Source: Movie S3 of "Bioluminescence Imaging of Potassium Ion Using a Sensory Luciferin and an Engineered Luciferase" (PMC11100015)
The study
The authors make a light-emitting potassium indicator from two parts, the luciferase BRIPO and potassiorin, a luciferin carrying a potassium-binding crown ether, and test it in purified protein, cultured cells, neurons and mice.

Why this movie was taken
It is part of the test in live animals. A BALB/cJ mouse received AAV carrying BRIPO in the hippocampus and cortex on both sides; two to three weeks later it was anaesthetised, luciferin was injected at the same sites (presumably potassiorin; the movie caption does not name it), and it was imaged whole in a dark box. During the series the mouse was briefly taken out for an intracranial glutamate injection. The pair is designed to glow less when potassium is bound, so light reports potassium inversely; it also falls as luciferin is used up. Single panel, pseudocolour from dark purple (10000) to yellow (30000), over a white outline. Exposures of 10 s without interval; no clock or scale bar.

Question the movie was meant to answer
Does the light from the brain change when glutamate is given locally, and if so in which direction, when and where?

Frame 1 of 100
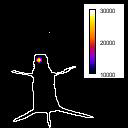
The system is the forebrain of an anaesthetised mouse, where AAV-transduced cells in the hippocampus and cortex make the luciferase BRIPO. BRIPO oxidises the injected luciferin, presumably potassiorin, and emits light. Potassium bound to the luciferin's crown ether dims that light, so output reports potassium inversely, scaled by how much enzyme and substrate meet.

Brain cells normally hold potassium at roughly 140 mM inside and about 3 mM outside, a gradient maintained by the Na⁺/K⁺-ATPase. Glutamate opens cation-permeable receptors and depolarises neurons, and potassium leaves them. If BRIPO sits in the cytosol, which the background does not state, that loss should brighten the signal, against a steady decline as luciferin is consumed.

At this first time point, presumably before glutamate, the reaction is already running: one compact focus glows inside the head, with its core in the upper part of the scale, while the trunk and limbs stay dark. Although both hemispheres were injected, the focus lies on one side of the head and the opposite side barely registers. Light there may fall below the 10000 display floor, probably through unequal transduction or luciferin delivery; a potassium difference cannot be inferred. Scattering through tissue and skull prevents assigning the light to cortex or hippocampus.

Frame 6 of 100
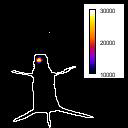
The BRIPO-expressing cells keep up a nearly steady light output over these roughly 50 s, so enzyme turnover, luciferin supply and potassium around the reporter together show no clear net change. The core of the focus stays in the upper part of the scale, flickering from one exposure to the next without a trend. Its margin looks somewhat brighter than at the start, but that difference appears in a single early step and then stops growing. Luciferin still spreading from the injection site into more transduced cells could do this, though video compression of so small a spot could too, so I would not read it as potassium leaving cells.

The decline expected from luciferin consumption is not yet visible, probably because the injected pool is still large or uptake offsets its use. The opposite hemisphere stays near or below the display floor. This serves as the baseline, presumably before glutamate, against which a later change can be judged.

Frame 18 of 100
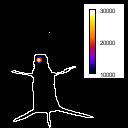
The BRIPO-expressing cells are still burning luciferin almost as fast as before, with at most the start of a slow decline over these roughly 120 s. The core of the focus stays in the upper part of the scale, while its flanks shift from mostly above 20000 to nearer that value. The margin dims, recovers, then stays somewhat lower in the last few exposures, so the drift barely exceeds the flicker.

If real, the fade is probably luciferin being oxidised or cleared faster than it reaches the enzyme. It would show first at the flanks, where the light was already weaker. Rising potassium around the reporter would also dim it, and intensity alone cannot separate the two, but nothing suggests a stimulus: there is no abrupt step, spread or new focus, and the opposite hemisphere stays near or below the display floor. A later glutamate response would have to stand out against this steady or slightly falling baseline.

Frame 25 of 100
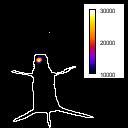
The BRIPO-expressing cells begin to emit more light during these roughly 70 s, the first change that leaves the baseline flicker. Light from the whole focus, counted above the display floor, varied by about 3% around its mean until now. It edges up from about frame 20, reaches about 17% above that mean at frame 24 and is still about 10% above it at frame 25, where only the core slips back. The flanks facing the midline also climb, from near 20000 to above 21000.

A rise removes support for the slow decline I considered in the last note, because luciferin that has been used up cannot add light. The direction fits potassium falling around a cytosolic BRIPO, as expected if glutamate receptors depolarise neurons and potassium leaves through their channels. Redistributed luciferin or a repositioned head could also raise the light, and no frame shows the injection. The opposite hemisphere remains near or below the display floor.

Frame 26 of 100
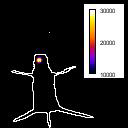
The BRIPO-expressing cells continue the rise that began in the last interval. The whole focus now gives about 14% more light above the display floor than during the first minutes, between the values of the two previous exposures, so this is part of a climb and not an isolated step. The core moves nearer the top of the scale and the flank facing the midline rises above 22000, while the focus stays on the same side of the head and the opposite hemisphere stays near or below the display floor.

Potassium-bound luciferin glows less, so a sustained increase fits neurons losing potassium after glutamate, with BRIPO in the cytosol. The injection probably fell in a pause shortly before, between about frames 19 and 24, but no frame shows it and the exposures alone do not time the pause. Injected fluid carrying residual luciferin to more cells, or a head replaced at a slightly different angle, could brighten the focus too. A return to baseline without further handling would argue against the second.

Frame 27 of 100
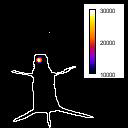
The BRIPO-expressing cells hold their higher output: the whole focus again gives about 14% more light above the display floor than in the first minutes. The core stays near the top of the scale and the flank facing the midline stays near 22000, while the outer flank gains. The brightest zone looks narrower in this exposure, but the light has not fallen; its distribution within so small a spot varies with compression.

Four exposures in a row now lie well above the baseline, which flicker does not explain. A net loss of potassium from depolarised neurons can last this long, because receptors and potassium channels stay open while glutamate remains and the Na⁺/K⁺-ATPase needs time to restore the gradient. More luciferin reaching the enzyme could look the same. A faint patch appears over the opposite hemisphere, but similar speckle lies outside the head, so a second responding site is not established.

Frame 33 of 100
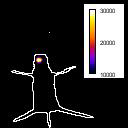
The BRIPO-expressing cells brighten further over these roughly 60 s and reach the highest output so far. Light from the focus climbs from about 15% above the early level at frame 28 to about 32% at frame 30, then stays between about 20% and 27% above it. Core and flanks rise together: the core nears the display ceiling, and the flank facing the midline lies between about 21500 and 24000.

A climb over about 100 s from onset fits potassium draining from the cytosol faster than the Na⁺/K⁺-ATPase can return it. In cultured rat cortical neurons given glutamate for 30 s, a cytosolic potassium sensor fell by about 15% within 200 s (PMC6331434), so a response of this speed is plausible. Luciferin spreading with the injected fluid remains an alternative, since intensity alone cannot separate substrate from potassium. The core is close enough to the ceiling for the true rise to be larger. The bright zone widens, as it would for a brighter scattered source, and the opposite hemisphere shows no consistent signal.

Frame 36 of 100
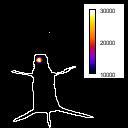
The BRIPO-expressing cells stay at their raised output over these roughly 30 s, with the focus giving about 20% to 30% more light above the display floor than in the first minutes. The core stays close to the display ceiling. The flanks vary from one exposure to the next, but on average they keep their gain.

A plateau means that whatever raised the light is now roughly balanced. If glutamate-depolarised neurons have lost cytosolic potassium, efflux through open channels would be about matched by Na⁺/K⁺-ATPase uptake. If extra luciferin was delivered, supply would match its oxidation and clearance. The movie does not separate these. With so little headroom in the core, a small further rise or fall there would be hidden, and the flanks are the better guide. The opposite hemisphere still has no consistent signal, so any response is confined to the side that was already glowing.

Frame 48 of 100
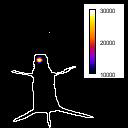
The BRIPO-expressing cells begin to come down from their peak over these roughly 120 s. Light from the focus holds at about 20% to 27% above the early level until frame 41, then eases to about 15% above it by the end. The core slips a little below the ceiling, the outer flank dims more, and the flank facing the midline keeps much of its gain. All of this is still brighter than in the first minutes.

A gradual fall fits neurons regaining potassium as glutamate is taken up or diffuses away and the Na⁺/K⁺-ATPase restores the gradient. Potassium that refills the cytosol binds the luciferin and dims it again. Consumption of luciferin, including any extra brought in with the injected fluid, would also lower the light. How far the decline goes should help: recovery should stop near the earlier level, while substrate loss could carry the light below it. The opposite hemisphere shows no consistent signal.

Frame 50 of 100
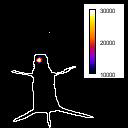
The BRIPO-expressing cells keep losing the light they had gained: the focus now gives only about 9% more light above the display floor than in the first minutes, against about 15% at the end of the last interval. The core dips and climbs back over these 20 s, but the total does not recover with it. The outer flank is already back at its early level and the flank facing the midline stays slightly raised.

The decline therefore continues, and the brighter core is flicker within it. That fits cytosolic potassium being restored after a glutamate-driven loss, although falling luciferin supply would look the same. A second stimulus would be expected to lift core and flanks together for several exposures, and nothing here does so. The opposite hemisphere still shows no consistent signal.

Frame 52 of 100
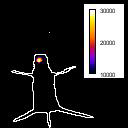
The BRIPO-expressing cells waver on the way down: over these 20 s the focus gives about 7% and then about 15% more light above the display floor than in the first minutes. The core hardly changes, and the increase lies mainly in the flank facing the midline, which rises above 22500.

One exposure this high, after three at 7% to 9%, does not establish a second rise, and its size is within the scatter around the decline. If the neurons are regaining potassium, recovery need not be perfectly smooth, but 10 s exposures of scattered light cannot show a separate potassium event at the midline flank. Luciferin exhaustion alone would not give back light. The cells remain above their early output, so recovery is incomplete. Faint light toward the opposite hemisphere is no stronger than the compression speckle outside the head, so a second site is not established.

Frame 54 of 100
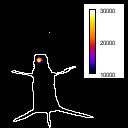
The BRIPO-expressing cells have nearly returned to their early output: the focus now gives about 6% and then about 5% more light above the display floor than in the first minutes. The bright zone contracts, the core sits at its early level, and the flank facing the midline falls toward 21000, so the bright exposure in the last note did not begin a second rise.

Core and flanks have now come down together over about two minutes. That is what restored cytosolic potassium would produce, as the Na⁺/K⁺-ATPase replaces what left during depolarisation. Loss of luciferin that had been redistributed by the injection could follow the same course. A head left in a new position is less likely to explain the whole rise, because the light has fallen again without any visible displacement. The opposite hemisphere shows nothing beyond speckle.

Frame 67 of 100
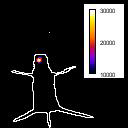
The BRIPO-expressing cells are back at their early output and hold it over these roughly 130 s. After one low exposure at frame 55, the focus stays within a few percent of the level it had in the first minutes, and the fall of the preceding minutes stops there. The core is slightly below its early level and the flank facing the midline slightly above.

The settling point matters. If luciferin exhaustion alone had caused the fall, the light should probably have kept sinking. A stop at the earlier level fits cytosolic potassium restored after a transient loss, with luciferin supply still keeping close to its oxidation and clearance. It could also mean that a passing surplus of luciferin has been used up. Brightening and recovery together took about 5 to 6 min. In cultured cortical neurons a cytosolic potassium sensor returned close to baseline about 400 s after glutamate was washed out (PMC6331434), so this timescale is plausible. The opposite hemisphere still shows only speckle.

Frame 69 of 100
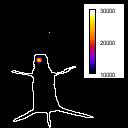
The BRIPO-expressing cells stay at their early output over these roughly 20 s. The centre of the focus dims for one exposure and recovers in the next, while light from the whole focus stays within about 3% of its early level, the same scatter as before the rise. The flank facing the midline stays just above 20000.

Luciferin running out, or potassium rising around the reporter, should lower core and flanks together for several exposures, so a single weak core does not show either. Potassium loss from depolarised neurons, with BRIPO in the cytosol, should brighten the focus as it did earlier, and no second rise appears even though the core is now off the display ceiling. The opposite hemisphere still shows only speckle.

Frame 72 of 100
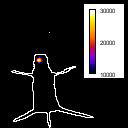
The BRIPO-expressing cells keep the same output over these roughly 30 s. The core of the focus brightens a little, but light from the whole focus stays within about 3% of its early level, so the cells neither gain nor lose light overall. The focus does not shift to the other side of the head.

The brighter core needs no potassium change: it stays below the level it held during the earlier rise, and the flanks do not climb with it. Luciferin supply probably remains in balance with its oxidation and clearance, and cytosolic potassium probably stays near the level to which it returned. The opposite hemisphere still shows only speckle, so no second response is recognisable.

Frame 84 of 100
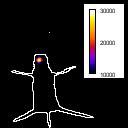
The BRIPO-expressing cells hold their early output over these 120 s, so the return to baseline is stable and no second response appears. Light from the focus varies between about 3% below and 6% above its early level, with no sustained trend. The core dips, recovers and dips again, and the flanks vary out of step with it.

After about 14 minutes of light, the luciferin pool probably still resupplies the enzyme nearly as fast as it is oxidised and cleared. A small potassium change could be hidden by the flicker, or cancelled by slow substrate loss, so steady light does not prove that potassium is constant. It does show that the transient brightening left no lasting increase. The focus stays in place and the opposite hemisphere shows only speckle.

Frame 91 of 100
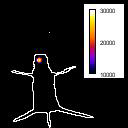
The BRIPO-expressing cells still show no sustained change over these roughly 70 s, so after about 15 minutes of light neither a second response nor luciferin exhaustion is recognisable. Light from the focus stays within about 5% of its early level. The core shows brief dips that reverse. In the latest exposure the outer flank takes a tint that is not on the scale, so compression prevents reading it as a local loss of light.

If neurons were losing potassium from a BRIPO-containing cytosol again, core and flanks should brighten together for several exposures, as they did in the earlier rise, and they do not. Luciferin is probably still reaching the enzyme about as fast as it is oxidised and cleared. The opposite hemisphere shows only faint speckle, like that outside the head.

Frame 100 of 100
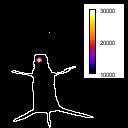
The BRIPO-expressing cells end the series glowing at the level at which they began, with no sustained change over these last 90 s. Light from the focus averages within about 1% of its early level. The core is slightly weaker than at the start and the flank facing the midline slightly brighter. The last exposure has pale tints that are not on the scale, so compression prevents reading a local potassium change there.

About 17 minutes of light without a lasting fall means luciferin probably kept reaching the enzyme as it was oxidised. The main event is therefore the temporary rise between about frames 20 and 55, confined to the injected side that was already glowing, followed by a return that held for more than 7 min. Its direction and time course fit cytosolic potassium lost during glutamate-driven depolarisation and then restored. No frame marks the injection, and redistributed luciferin could also brighten the focus for a time. A vehicle injection recorded in the same way would separate them.

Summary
Transduced cells in the mouse forebrain make BRIPO, which oxidises the injected luciferin (presumably potassiorin) and emits light. Potassium bound to the luciferin dims it, so potassium loss from a cytosolic reporter should brighten the cells, while luciferin use should fade them.

Times count exposures only and exclude any pause. One focus glowed on one side of the head throughout, and the opposite hemisphere stayed near or below the display floor. Output was steady to within about 3% for the first 3 min. It began to rise at about frames 20 to 24 (3 to 4 min), peaked between frames 30 and 40 (5 to 7 min) at about 24% more light above the display floor, and was back at its early level by about frame 55 (9 min). It then stayed flat to frame 100 (about 17 min). In total displayed value, floor included, the rise was about 11%. These sizes are read from a compressed display whose core was near its ceiling, so the true rise may be larger.

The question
Yes, the light changes: it rises temporarily, by about a quarter of the light above the display floor, in the focus that was already glowing. It starts about 3 to 4 min into the exposures, takes about 100 s to reach its peak and about 150 s to fall from the end of the peak to the early level. Compare frames 15, 34 and 60. The direction fits glutamate depolarising neurons that lose cytosolic potassium and then regain it. In this study's cultured HEK cells, induced potassium efflux also brightens the signal, by about 30%. In cultured rat cortical neurons, a cytosolic potassium sensor fell within 200 s of a brief glutamate exposure and returned close to baseline about 400 s after washout (PMC6331434).

The movie does not prove the cause. No frame shows the injection, so its time is inferred from the rise. Injected fluid that spread luciferin to more cells, or a change in blood flow, pH or oxygen, could also brighten the focus for a time. The focus does move very slightly toward the midline around the rise and stays there, perhaps from handling, but the light returns to its early level, so repositioning alone is unlikely to explain it.

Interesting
First, the rise is slow and reversible. Gradual efflux against Na⁺/K⁺-ATPase uptake would give this shape, but so might diffusion of glutamate or luciferin. I am confident of the shape and moderately confident of the cause. A vehicle injection, and a potassium-insensitive luciferin, would test it.

Second, only one focus clearly glows although both hemispheres were injected, and only that focus brightens. Unequal transduction or luciferin delivery is likely, though blur in so small a spot limits how well two nearby sites could be separated. Staining both sides for BRIPO would help. A response on the dim side would go unseen below the display floor.

Third, apart from the temporary rise the cells emit for about 17 minutes without a clear decline. Luciferin may persist as a local depot or clear slowly. Measuring luciferin in tissue over time would test this.

Fourth, no travelling change is visible. In other work, spreading depolarisation crosses cortex at about 4 mm per minute (PMC8047013). Scatter and 10 s exposures could hide one here, so I have low confidence that none occurred. Recording cortical DC potential during imaging would settle it.

